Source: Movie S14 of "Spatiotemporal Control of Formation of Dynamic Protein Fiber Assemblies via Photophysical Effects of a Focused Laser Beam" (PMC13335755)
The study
A cell-free system. The authors focus a continuous 1064 nm laser at an air/solution interface of a droplet of purified porcine brain tubulin, with or without the motor protein kinesin and ATP, and film the protein material at the focus.

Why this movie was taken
It tests tubulin containing a small fraction (about 4%) of chemically crosslinked dimers (20 µM tubulin in total), with kinesin, 1 mM ATP and GTP. The laser (1 W) was aimed at the side air/solution interface for 20 min to make a fibre aggregate; the matching figure images were taken after it was switched off, and the movie probably covers that period. Single greyscale transmission panel, no fluorescent marker shown. The diagonal dark and bright band is unlabelled but presumably the interface. The fine stripes over the image are probably imaging fringes. No clock or scale bar is visible; frame interval is not stated.

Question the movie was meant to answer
What, if anything, happens to the shape, position and fibres of the aggregate over time?

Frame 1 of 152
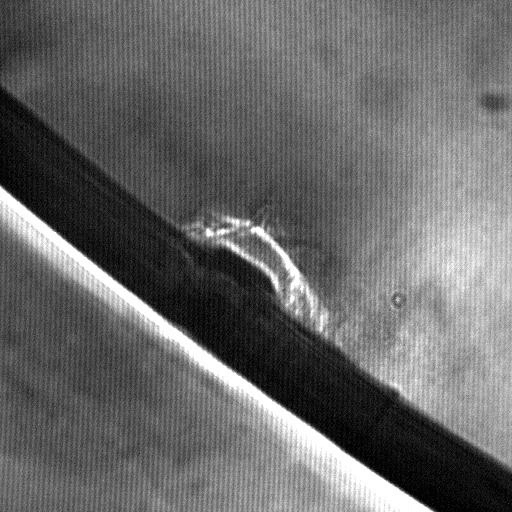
Purified tubulin dimers, a few percent of them chemically crosslinked, share this droplet with kinesin, ATP and GTP. In other work, GTP-bound dimers assemble into microtubules, and kinesin steps along them by hydrolysing ATP; where motors link neighbouring filaments, they can slide, bend or bundle them. The focused laser adds optical force and probably some local heating, which can concentrate protein at the interface and favour assembly. Crosslinked dimers might stiffen the network, tie filaments together or disturb the lattice. The experiment asks whether the resulting aggregate holds its shape and place, relaxes, falls apart or is remodelled by motors, probably with the laser now off.

At the start the aggregate is already built and sits against the presumed interface. Protein has gathered into two thick, curved strands that converge toward the ends of an arch bulging away from the interface, apparently into the solution. A finer mesh fills the arch's lower flank, and thin fibres splay from its upper end, so the material looks fibrous rather than like a smooth condensed drop. The bowed shape could reflect stored bending stress or simply the boundary on which it grew. Transmission contrast cannot show whether the strands are microtubule bundles or other tubulin aggregates, and one frame cannot reveal motor activity.

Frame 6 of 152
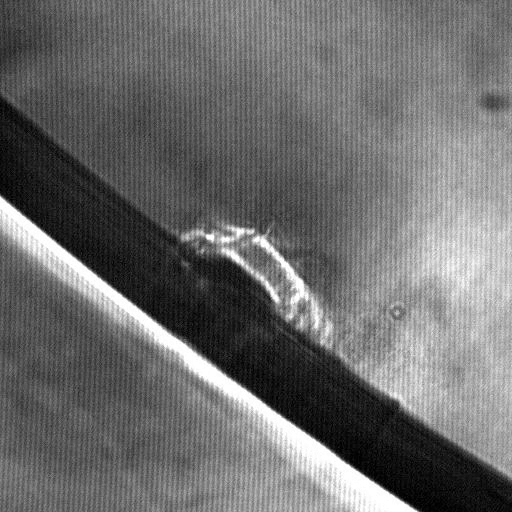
The fibre aggregate holds together and stays attached at the presumed interface, while its network begins a small change of shape. Most of its displacement is not its own: the interface and a small particle in solution shift with it by nearly the same amount, mainly in the last step, so the whole sample has moved.

Beyond that shared shift, the strand nearest the interface loses its sharp bend and becomes a smoother, straighter curve. The mesh at the lower flank reaches slightly farther along the interface and shows more distinct loops. The bundles could be relaxing stored bending stress, probably while crosslinks keep them joined. Kinesin sliding linked microtubules could also reshape the arch, as could interfacial tension or flow pulling on it. Some detail may instead come from a small focus change, since faint material behind the arch also changes in clarity. There is no clear sign of breakup or dissolution, and these frames cannot yet separate motor work from passive relaxation.

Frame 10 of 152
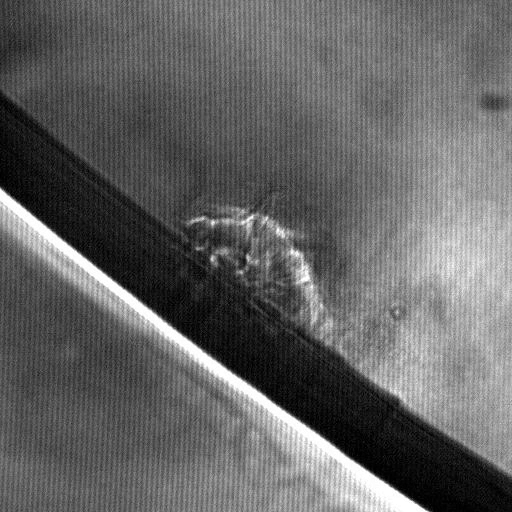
The aggregate suddenly springs open, probably because the interface that had been holding it bowed lets go. The two strands change little at first, then separate within a single frame step: the outer arch moves farther into solution, while the inner strand drops toward the interface and breaks up into short, curled pieces. In the same step, the dark bulge under the arch flattens and a kink on the band's far edge disappears. The nearby particle stays still, so this is not whole-sample drift.

The protein network then settles more gently, with a wrinkled mesh filling the former gap and the outer fibre tuft still attached. This timing favours mechanical release over kinesin sliding, although motors could contribute and the frame interval is unknown. Perhaps the laser has just gone off, ending local heating or optical pressure. The smooth inner strand called a bundle earlier may have been partly a protein-coated boundary of the bulge. Crosslinks or entanglement probably keep the opened network together; some fine detail may reflect refocusing.

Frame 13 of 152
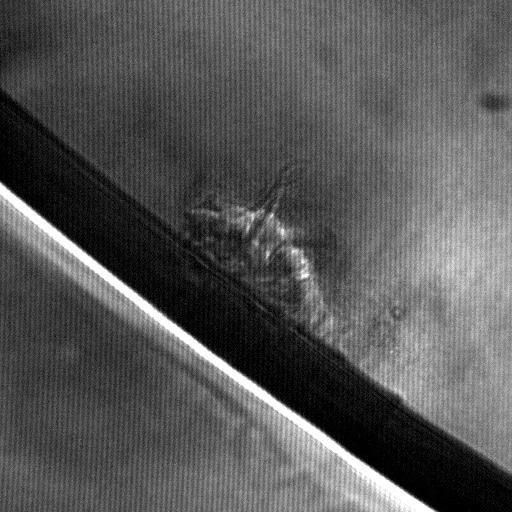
The opened aggregate keeps unfolding, with its fibres splaying into solution while its base stays at the interface. The short curled pieces beneath the arch disappear as separate features and a looser mesh occupies their place. Then the outer arch loses its continuous rim, and the tuft at its crest lengthens into paired, straighter strands that can be traced back into the body.

The interface also edges toward the solution and pushes slightly into the aggregate's side, while the nearby ring-shaped particle stays put. Interfacial movement could therefore be pressing on the network and turning its fibres outward, along with release of stored bending stress. Kinesin sliding could extend the tuft too, but the outward turning alone does not identify it. Growth by new tubulin assembly is also unproven: the strands may have swung into focus, and the dimmer rim may have tilted out of it. The connected body suggests rearrangement rather than wholesale dissolution.

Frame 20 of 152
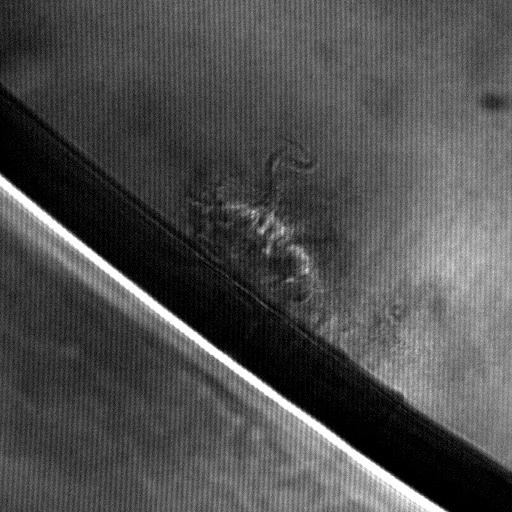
The fibre tuft at the crest of the aggregate now bends actively-looking, which strengthens the case for kinesin-driven sliding. The paired strands come together as one strand that stays rooted in the body while its outer part bends over, first at the tip, then into a hook, then into an S whose curves fold tightly by the end. Simple release of bending stress should straighten a free strand, not buckle it more. In other kinesin–microtubule systems, bundles bend and buckle when motor clusters slide their filaments past one another [PMC9730755], and some beat. Here only progressive folding is visible, not a repeated beat.

The small ring-shaped particle in solution stays still, arguing against whole-sample drift, but local flow from the interface, which again edges toward the solution, or built-in fibre curvature could also bend the strand. The body loses its dense lower rim yet remains joined, so protein may be rearranging, dispersing or leaving focus. The strand's longer traceable length does not prove tubulin growth.

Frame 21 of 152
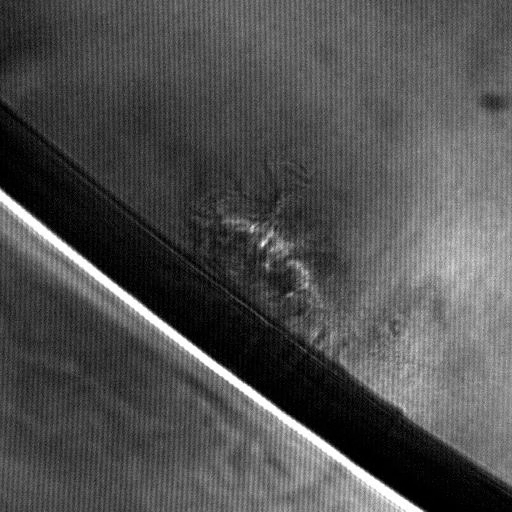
The aggregate keeps its form through this step, and the interface does not retreat: the body, the interface with its small kink, the ring-shaped particle in solution and marks on the air side all shift together by nearly the same amount. The whole sample has therefore moved in view, as it did once before the arch opened, and this displacement says nothing about how firmly the protein is coupled to the interface. The body's loops keep their arrangement, so the network simply rides along intact.

The free strand does change beyond the shared shift. It loses its tight S and becomes a fainter, frayed set of fibres, still rooted in the body. Its filaments may be splaying apart, as kinesin sliding could do, but a tilt out of focus, or liquid stirred as the sample moved, could also blur and unfold it. A change in this single step is therefore weak evidence either for or against motor-driven bending. Loss of contrast here is not evidence of depolymerisation.

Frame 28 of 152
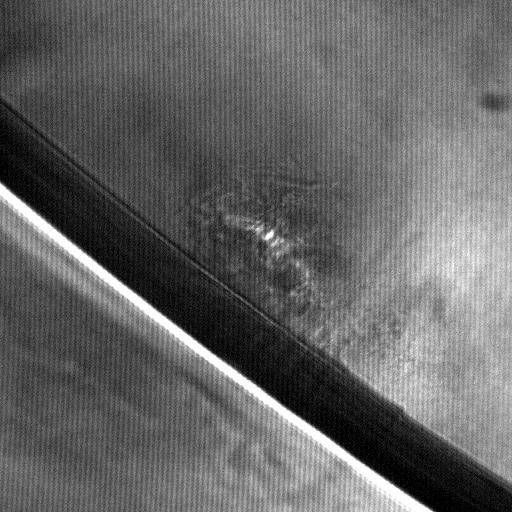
The free strand bends again after its brief fraying, which keeps kinesin-driven sliding in play. It reappears as a distinct stem rooted in the body with its tip swung sideways, so the fraying was probably partly tilt or defocus rather than lasting separation of fibres. The stem then curves over into a broad hook, its outer part folding back above the body. By the end the stem has faded and several fine fibres lie across the crest, so the strand may have splayed or rotated out of focus.

The edge of the interface beside the aggregate creeps only slightly toward the solution, with the body following it, while the strand moves much farther and changes shape. Simple carriage by the interface cannot explain that. Elastic recoil could, and so could local flow: the interface band is narrowing by several percent as its far edge advances, so the meniscus is changing shape and may be moving liquid. Fold, opening and refold resemble a bending cycle but do not yet establish a regular beat. The body's loops persist with the lower one fainter, so the crosslinked or entangled base apparently holds while its free fibres rearrange.

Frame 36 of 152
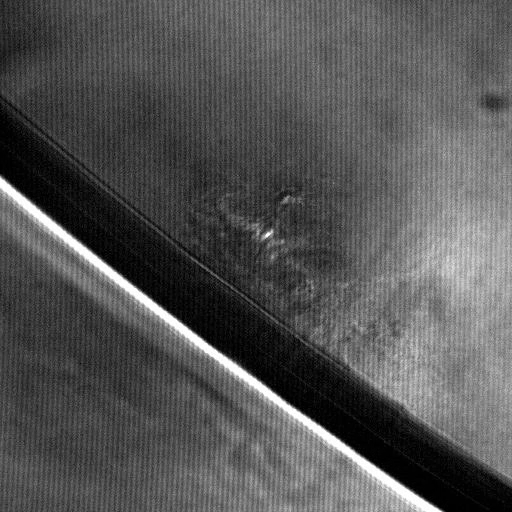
The free strand goes through another round of straightening and folding, so its bending now looks recurrent, as expected if kinesin keeps sliding linked microtubules against each other. The stem reappears, still rooted in the brightest part of the body, and a long fine fibre reaches sideways from its top. The strand then leans over as one fairly straight process, and finally its tip curls into a compact hook close to the body.

The body's brightest point barely moves during this, and the interface creeps only slightly toward the solution. Carriage by the body therefore cannot explain the folding, and a purely passive strand should not keep refolding unless local flow drives it. Flow remains a real possibility, because the dark interface band goes on narrowing as its far edge advances. The rounds differ in shape, so this is not yet a regular beat.

Meanwhile the body's bright ridge shortens and its lower loop fades. Its dense bundles may be loosening or losing protein, but tilt and a slight overall dimming could contribute.

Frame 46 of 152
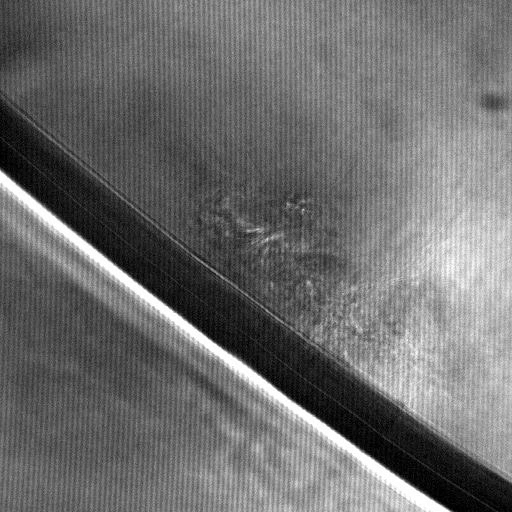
The free strand stays folded this time instead of straightening again, and its hook breaks up into a small cluster of bright points near the crest. The hook keeps its outline at first, tightening slightly, then loses it around the middle of the interval and does not recover. Kinesin could have pulled the strand into a compact tangle or splayed it into finer fibres, but fibres turned end-on or out of focus would also look like points. The missing re-extension weakens the idea of a regular beat.

The body's texture is loosening: its single brightest spot gives way to several fine, roughly parallel streaks, as if a dense bundle had opened into thinner ones, by motor sliding or passive relaxation. As a whole, however, the body begins to compact, losing about 2% of its length along the interface and about 7% of its height. The base stays joined, while the interface creeps slightly further toward the solution and may press on it. The whole field brightens, so the earlier overall dimming was probably optical, and fading alone cannot show protein loss.

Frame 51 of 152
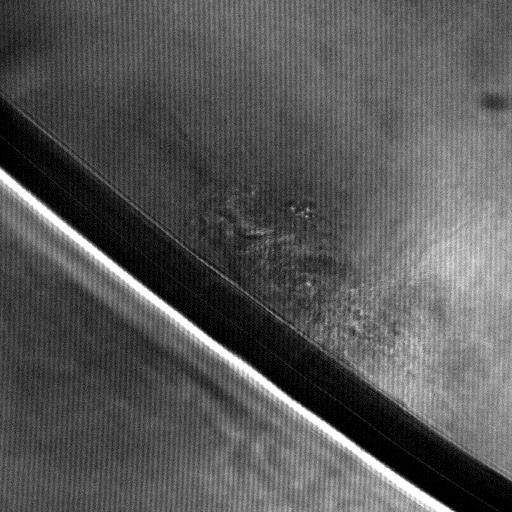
The aggregate's free strand is now quiet, neither re-extending nor folding into a new hook, but the body it came from keeps compacting. The cluster of bright points persists as it glides along the interface toward the lower flank, so it is a lasting compact tangle or a set of fibres held at a new angle, not a passing stage of a beat. The body meanwhile loses about another 2% of its length and 4% of its height. Kinesin may be stalled in the tangled strand yet still pulling linked bundles together in the body; elastic settling or flow along the interface could carry the tangle too.

The body's parallel streaks soften into shorter, grainier texture, while the lower flank's bright spot stays in place and the base remains joined. The field also dims, so weaker contrast is not evidence of lost protein.

The dark interface band narrows a little more because its far edge moves toward the solution about twice as far as the edge beside the aggregate. The meniscus may be changing slope, perhaps through evaporation, with only a slight push on the network.

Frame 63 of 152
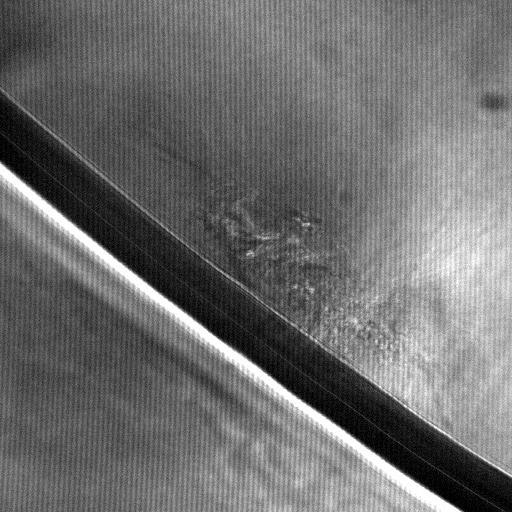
The aggregate goes on compacting while it slides along the interface. The compact tangle at the crest now sinks toward the body as well as gliding along it, and stretches from a cluster of points into short streaks. The upper flank moves along the interface toward the lower flank, which hardly shifts, so the body loses about 4–5% of its length and 7% of its height. Meanwhile the interface advances slightly toward the solution. Unequal movement of the two flanks is a change of shape, so neither whole-sample drift nor simple carriage by the interface can account for it.

Kinesin pulling crosslinked or entangled bundles together could produce such a contraction; in other work, crosslinking motors make microtubule networks contract locally [PMC6198040]. Squeezing by the advancing interface could flatten the body but should not by itself shorten it along the interface. Elastic settling, flow along the interface or a tilt of the aggregate remain possible, and the steady pace does not decide between them.

The body regains distinct, bright short strands, so its earlier softening was probably partly a focus change. The whole field, including the dark band, also brightens, so this is not evidence of new tubulin assembly. The free strand still does not re-extend, and the base stays joined.

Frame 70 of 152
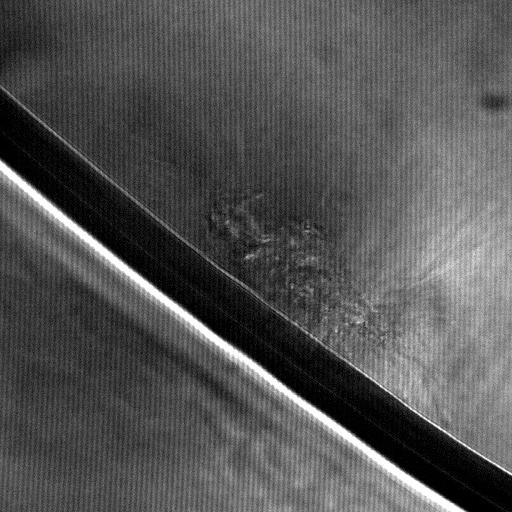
The aggregate goes on compacting at much the same pace, and its lower flank now shows a fan of fine, nearly straight fibres reaching into the solution. Faint traces of the fan were already there, and it becomes gradually clearer while the field dims, so the fibres may be coming into focus rather than newly assembling. If they are microtubule bundles, their straightness suggests that they are stiff or held taut, perhaps by flow or by kinesin pulling at their rooted ends. Refractive streaks from heat or concentration gradients could look similar.

The tangle at the crest sinks further toward the body and the upper flank creeps inward, while the lower flank's bright spot hardly moves and the interface advances slightly. The advancing base may therefore be squeezing the network from below, which would help explain its loss of height, about 6% here. The simultaneous 2% shortening along the interface is not expected from squeezing alone and leaves motor contraction open. The body's main strands keep their arrangement, and no free strand beats.

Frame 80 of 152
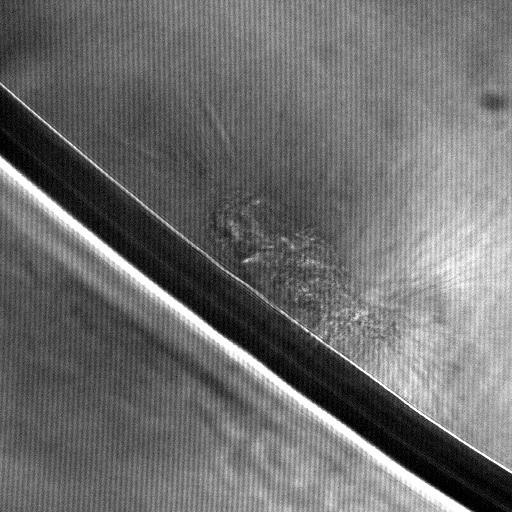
The aggregate keeps settling into a shorter, denser body, and straight fibres now reach into the solution from both flanks. Fine straight streaks appear beyond the upper flank early in the interval and persist, while the lower flank's fan gradually gains more lines. Together they point roughly outward from the body, as microtubules would if kinesin were gathering one set of ends; in other work, crosslinking motors that hold on to filament ends sort microtubules into such asters [PMC6198040]. However, the streaks appear over already faint material, sharpen as the field brightens and do not visibly lengthen from their roots, so a focus change or refractive gradients could explain them without assembly or sorting.

The crest tangle sinks toward the body while the lower flank's bright spot stays where it is and the interface creeps further toward the solution. Loss of height could come from squeezing by the interface or from motor contraction, but the loss of height is slower than before. The main strands keep their order, so the crosslinked or entangled core is holding, and no free strand resumes bending.

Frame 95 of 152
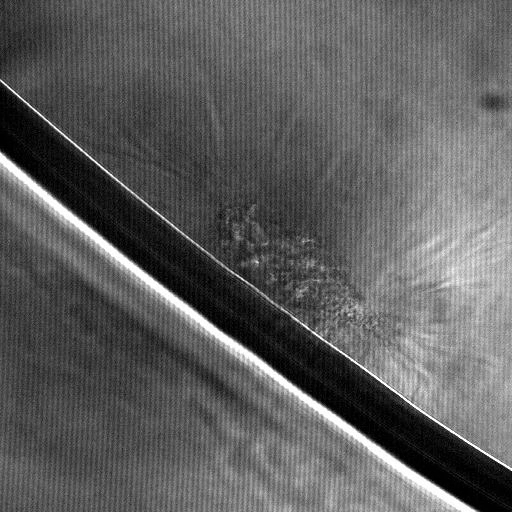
The aggregate keeps contracting slowly, mainly because its upper end is drawn toward a nearly stationary lower end. The upper flank moves inward along the interface and the crest tangle sinks a little, while the lower flank's bright spot hardly shifts. The interface advances only slightly, and carriage by it cannot shorten the body by the 2–3% that it loses along the interface. Kinesin drawing crosslinked or entangled bundles together fits, but elastic settling or outflow of liquid from the network remains possible. The body's short strands break up into finer grains, perhaps as bundles crumple or tilt.

The surrounding fibres change too. The clearest streak beyond the upper flank swings to a new angle, bows and becomes visible farther out into solution, while the lower flank's fan sharpens into separate, gently curved lines even as the field dims. This weakens my earlier idea of stiff or taut fibres. Real filaments extending, bundling or being dragged by the shrinking body could look this way, but flow or moving refractive gradients could too. The outer streaks are not clearly traceable into the body, so an aster is unproven.

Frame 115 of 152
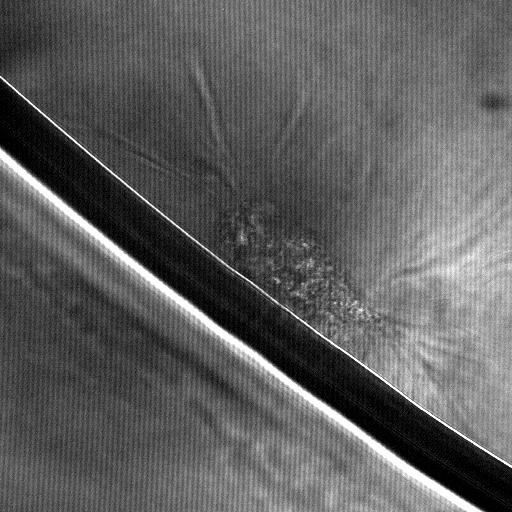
The material around the aggregate is gathering into fewer, clearer bundles that converge on both ends of the body, strengthening the case for an aster-like arrangement. Three streaks beyond the upper flank sharpen gradually, and the longest becomes traceable almost down to the body there, so my earlier doubt that they connect to the body is weaker. The lower flank's fine fan also regroups into broader, curved strands pointing back to that end.

The outer end of the longest streak also moves steadily outward into solution, and does so through both bright and dim phases of the field. Tubulin assembly at the tip could lengthen it, or kinesin could be pushing overlapping filaments apart, as motors do between antiparallel microtubules in other systems [PMC9730755]; gradual entry into focus or a moving refractive gradient could still mimic this.

The body's height has almost stopped changing, but it keeps shortening along the interface, by about 4%, as both flanks now move inward and its grains rearrange. The interface creeps slightly toward the solution without flattening it further. Shortening without flattening points away from simple squeezing and toward contraction within the network, by motors or by elastic settling.

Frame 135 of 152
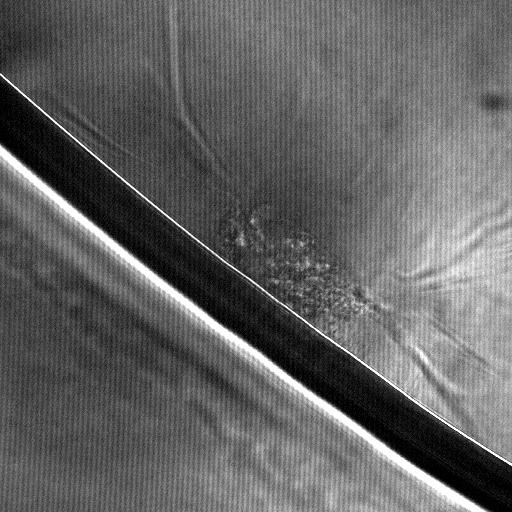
The fibres around the aggregate keep merging into fewer, thicker bundles, and some lengthen and bend outward, which looks less like simple inward gathering. The lower flank's fan resolves gradually into two main strands leading away from the body's end, and the bundles above them sharpen as well. Beyond the upper flank, the visible end of the longest strand keeps advancing until it leaves the field, making the strand about as long as the body; it also swings toward the interface and bows into a bend while its near end stays close to the body.

In other kinesin–microtubule networks, antiparallel sliding extends bundles, which bend and buckle [PMC9730755], and this could explain the order seen here. Flow could bend them too, and a focus change could mimic lengthening.

The streak nearest the interface shifts outward and loses its visible link to the upper flank, while another fades, so my aster-like reading is weaker on this side. The body still shortens by about 4% along the interface, now mainly from its lower end, and keeps its height, while its grains become patchier, perhaps through loosening or tilt. The interface creeps only slightly toward the solution, too little to explain the bending.

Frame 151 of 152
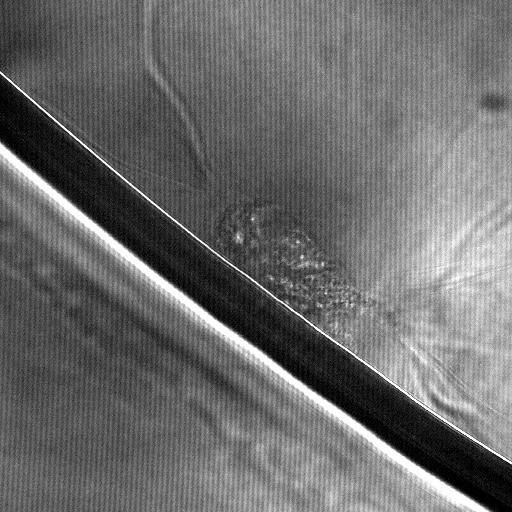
The fibre bundles keep bending and regrouping while the dense core shortens by only about 2% more, so late remodelling is concentrated in the material around the body. At the lower flank, the strand nearest the interface folds progressively, its outer part turning back toward the solution, while its neighbour swings in beside it. Kinesin sliding could extend and buckle one bundle while drawing another against it, as in other motor–microtubule networks. The higher bundle instead loses its hooked end and becomes finer, straighter streaks, so the earlier thickening was not general.

Beyond the upper flank, the longest strand sweeps toward the interface and its bend shifts outward. Its visible near end moves off the body, further weakening the aster reading. The core itself, which had been sliding toward its lower end, now slips slightly the other way along the interface, although marks on the air side stay still. Strands at both ends swing toward the interface, so shared flow is a serious alternative to motor work. The core's place against the interface persists to the end, probably through crosslinks or entanglement.

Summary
In this cell-free mix, tubulin can assemble into microtubules, and kinesin, fuelled by ATP, can slide linked filaments; the few crosslinked dimers may stiffen or tie the network. No clock is shown, so times are frames, and about two in five frames repeat the one before, so fine timing is unreliable. The aggregate began as a bowed fibrous arch against the presumed interface (frame 1), relaxed slightly, then sprang open in one step (frames 7–8), probably by releasing stored stress. Its fibres splayed outward by frame 13. A strand rooted in the body folded into an S by frame 20, frayed, and refolded through about frame 36, then collapsed into a compact tangle (frame 46). From about then to the end the body contracted, by roughly a fifth along the interface and a quarter in height; the flattening stopped near frame 115 while the shortening continued and slowed last. Around it, fine fibres became clearer and regrouped into fewer bundles that bent and swung until frame 151, and the longest extended outward until it left the field. Kinesin sliding fits the refolding, contraction and extension, but flow, elastic recoil and focus changes remain possible throughout.

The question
Partly. The aggregate does not keep its original form. Its arch opens (frames 6–13), its free strand folds repeatedly (frames 13–36), its body becomes shorter, flatter and grainier (frames 36–151), and surrounding bundles lengthen, bend and regroup (frames 80–151). It stays beside the interface but slides along it, first toward its lower end and slightly back at the close. Two sudden jumps (frames 5–6 and 20–21) move the whole sample in view and are not movements of the aggregate. The interface band narrows by about a third, mostly before frame 40, so its meniscus is changing and could drive flow. Overall brightness rises and falls repeatedly on both sides of the interface and is optical. Without a clock, a laser-state marker or a no-ATP control, the cause is not shown.

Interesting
First, the arch opens abruptly as the bulge beneath it flattens (frames 7–8). The aggregate may store bending stress held by optical or interfacial force. I am moderately sure of mechanical release, unsure of its trigger; synchronise the laser shutter with faster filming, with and without kinesin.

Second, one rooted strand refolds several times, then stops as a tangle just as the body starts to shorten (frames 20–46). This could be motor-driven buckling that jams on crosslinks or entanglement, with the same motors then pulling the network together. Squeezing by the interface would flatten the body but not shorten it along the interface. I am confident of the contraction, but confidence in motors is low to moderate; replace ATP with a non-hydrolysable analogue, vary the crosslinked fraction, and track beads for flow.

Third, while the core contracts, long curved bundles outside it extend: the visible end of the longest advances steadily from about frame 80 and leaves the field near frame 135. New assembly or motor-driven extension would explain a steady advance; existing fibres coming gradually into focus or refractive gradients could mimic it. In other work, tuning filament concentration and bundling switches one motor–microtubule mix between contraction and extension [PMC9835929]; here both appear side by side. Confidence that the bundles are microtubules is low. Fluorescent tubulin with focal stacks would show whether they are filaments, and adding a second tubulin colour late would reveal new growth.

